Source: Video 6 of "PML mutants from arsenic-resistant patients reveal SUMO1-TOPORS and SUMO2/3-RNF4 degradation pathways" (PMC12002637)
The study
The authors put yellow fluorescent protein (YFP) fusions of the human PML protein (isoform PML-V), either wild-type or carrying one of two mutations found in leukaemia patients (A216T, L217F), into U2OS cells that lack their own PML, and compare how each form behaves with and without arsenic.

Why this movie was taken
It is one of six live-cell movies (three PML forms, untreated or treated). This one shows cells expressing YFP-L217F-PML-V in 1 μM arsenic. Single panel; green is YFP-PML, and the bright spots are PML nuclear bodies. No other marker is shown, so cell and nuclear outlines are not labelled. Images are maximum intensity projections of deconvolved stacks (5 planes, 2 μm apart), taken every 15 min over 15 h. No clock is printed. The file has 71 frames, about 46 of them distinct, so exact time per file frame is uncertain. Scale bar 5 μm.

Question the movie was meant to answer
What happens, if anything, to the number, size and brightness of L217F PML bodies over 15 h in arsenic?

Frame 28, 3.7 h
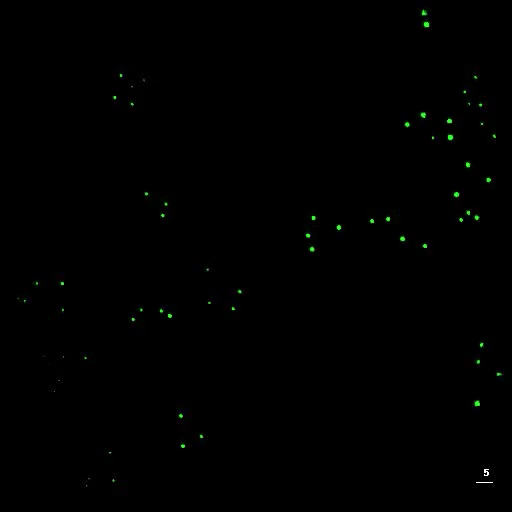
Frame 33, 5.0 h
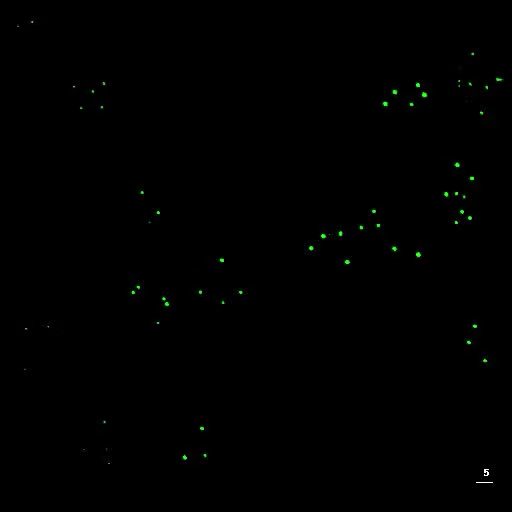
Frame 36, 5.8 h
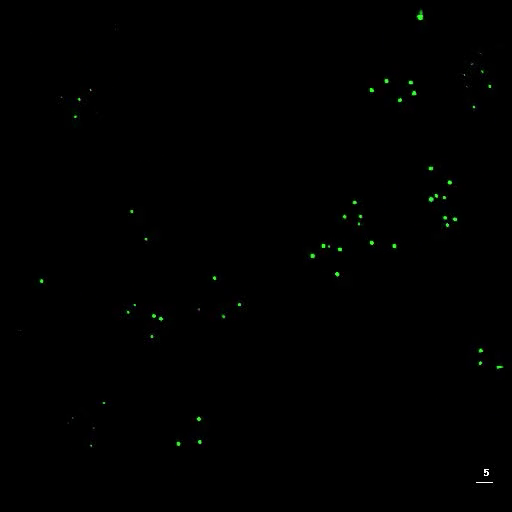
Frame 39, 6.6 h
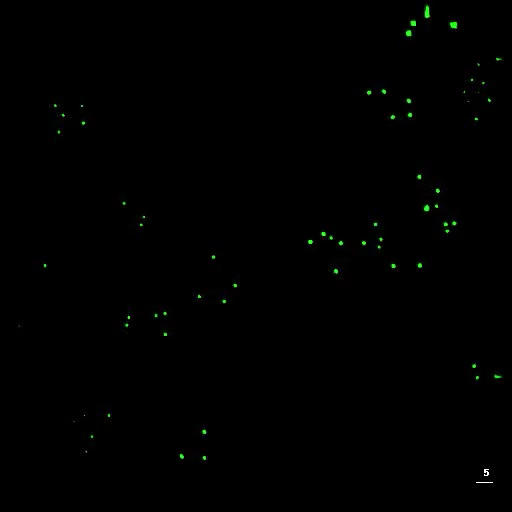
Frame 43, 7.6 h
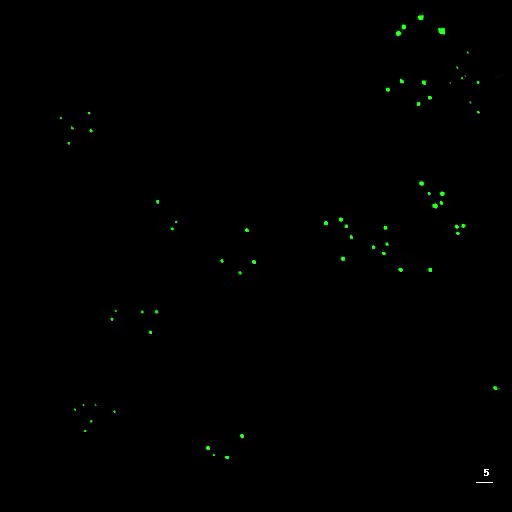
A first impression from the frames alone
Several new L217F bodies first appear on the line joining two established bodies. Seen in frames: the central nucleus's fifth body emerges between two large bodies and is almost exactly collinear with them at 5.0 to 5.5 h. The right-hand body at 7.1 h starts close to the midpoint of two established bodies. The 7.6 h bottom body lies between two others and all three are in a row at 8.2 h. The upper-right spot at 11.6 h sits at the midpoint of two neighbours, and the one at 3.4 h also lies near such a line. Counterexamples exist: the central-right births at 4.2 and 12.1 h, the right-hand one at 7.9 h and the second bottom one at 10.8 h are not obviously between bodies. The notes treat these births separately and do not mention shared geometry. Inference: new PML may nucleate along a shared chromatin or nuclear track, or a thin strand too faint to display may join bodies and leave a satellite when it breaks. Chance and projection are serious alternatives, because few bodies share a small nucleus.

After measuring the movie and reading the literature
New PML bodies between old ones: chance suffices
Small new PML bodies do appear and grow in these nuclei, but only 6 of 13 clear cases appeared close to a line joining two older bodies, which is about what scattering them through the nuclear interior would give, although a general preference for the interior cannot be ruled out.

The decisive tests, 3D position within an outlined nucleus and raw intensity along the supposed line, cannot be run on this movie. It is a clipped maximum projection of planes 2 um apart with no DNA marker. What follows rests on 13 births in one movie.

PML bodies are protein assemblies in the nucleus. In L217F cells in arsenic their average number is stable (Fig. 1D), but beneath that average small bodies appear and grow. The first reader saw several appear on the line joining two older bodies and suggested a shared track or a broken strand.

The births are seen. Tracking each spot against its neighbours finds all five named on-line cases, and newborns brighten about eightfold in under three hours. The named cases start 2.1, 2.1, 1.3, 3.4 and 0.2 pixels from a line, at 0.31 um per pixel.

The shared geometry is not established. A nucleus with four to seven bodies has many pairs, so most of its middle is near some line. Six of 13 births were within 2.5 pixels, against 3.8 expected for random interior points (P=0.14); 6 of 13 subtended at least 150 degrees, against 4.1 (P=0.18). Planted on-line births are detected in 87% of runs when half are on lines.

Some measurements go the other way. If the nucleus is assumed larger, P falls to 0.005-0.02 for distance; if tighter it rises to 0.6-0.8. Swapping each newborn with the other bodies of its own nucleus gives P=0.019 for distance and 0.005 for rank in the curated list, and 0.037 and 0.12 in the automatic list. That favours newborns being more interior than old bodies but does not single out lines. It is patchy in the other movies and reversed in untreated wild type.

Mechanism is untested. There is no extra light along the future line (1.45 vs 1.25 grey levels, P=0.23). Three nearest older bodies show no loss at birth, but one dims across two births and two others fade slowly, so fission is unlikely rather than excluded. Six of seven near-aligned newborns stay roughly aligned later while one does not; I have no chance expectation for that.

The passages and figures I opened do not report birth positions. The nearest paper opened ties PML bodies to nuclear actin after DNA damage. My conclusion: real births, an alignment that chance can explain, and a weak hint of interior preference.

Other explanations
1. Interior bias without any line or track: about 20%. For: exchange test in this movie; nearest older body at birth 11.2 px vs 8.4 px for random points (partly a resolution limit). Against: absent in A216T and WT+As, reversed in WT; hand-picked set.
2. Shared chromatin or actin track: about 6%. For: #189, #190, #191, #229, #234 and #289 stay at roughly 139-179 deg for about 8-11 later frames. I have no null for persistence; slow relative movement and choosing the best of many pairs could give the same. Against: #160 falls from 167 to 129 deg in 30 min and later to 87; no label for DNA or actin.
3. Breaking strand or fission: about 6%. Against: before birth, on-line light is 1.45 vs 1.25 grey levels on matched rays (46 half-rays, six births, Wilcoxon P=0.23); nearest older bodies of #191, #229 and #234 show no step loss at birth. For: the older body nearest to both #173 and #190 dims from about 3.8 to 2.7 (thousand units) across those two births, and the neighbours of #160 and #183 dim slowly over the following 1-2 h. Saturation and black clipping mean this test is weak either way.
4. Bodies entering a sampled z-plane or passing the display threshold: about 6% as the whole explanation; possible for single cases (#173 appeared bright).

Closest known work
Nearest opened: PMC9755150 (passages read). U2OS PML bodies lie along damage-induced nuclear F-actin, which is needed for their fission, and it cites earlier work that microbodies have non-arbitrary predetermined sites. Same: a possible scaffold for new PML bodies. Differs: etoposide damage, fission, movement along filaments not caught in time-lapse. What would be new here is births positioned between existing bodies without damage or fission, and that is not established.
PMC2854101 (passages read): assembly dynamics of PML bodies in live cells; its abstract says formation was measured; no birth geometry in the passages I read.
PMC4345468 (passages read): PML bodies avoid the centre in normal and prefer it in transformed fibroblasts; relevant to the interior-bias rival; fixed cells.
PMC3353971 (not opened; search hit): low object number per nucleus affects standard spatial-pattern tests.
PMC12254321 (passages read): chromatin heterogeneity and engineered condensates; no birth geometry of PML bodies in the passages.
PMC3889398 (passages read): PML isoforms in arsenic; passages returned do not describe births.

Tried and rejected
Per-birth Fisher tests (none significant for the hull or rotation nulls in any movie). Rotation about the nearest body (curated P=0.18). Monte Carlo counts with planted controls. Neighbour-intensity test for fission (no step in three clear cases, dimming in others, limited by saturation). Bridge test with parallel-line control was unfair because the controls lay farther from halos; replaced by matched rays. Nuclear grouping and hull-size sensitivity (unstable). Leave-one-out comparison pooled over nuclei (established bodies >=150 deg 19% vs 9 of 22 births) mixes nuclei of different body number; replaced by the within-nucleus exchange test. 'Older' in checks means present in at least one earlier frame, so a few flanking bodies are themselves recent. Correction on re-reading: I had said #289 loses alignment; it dips to 148 deg and recovers to 154-174.

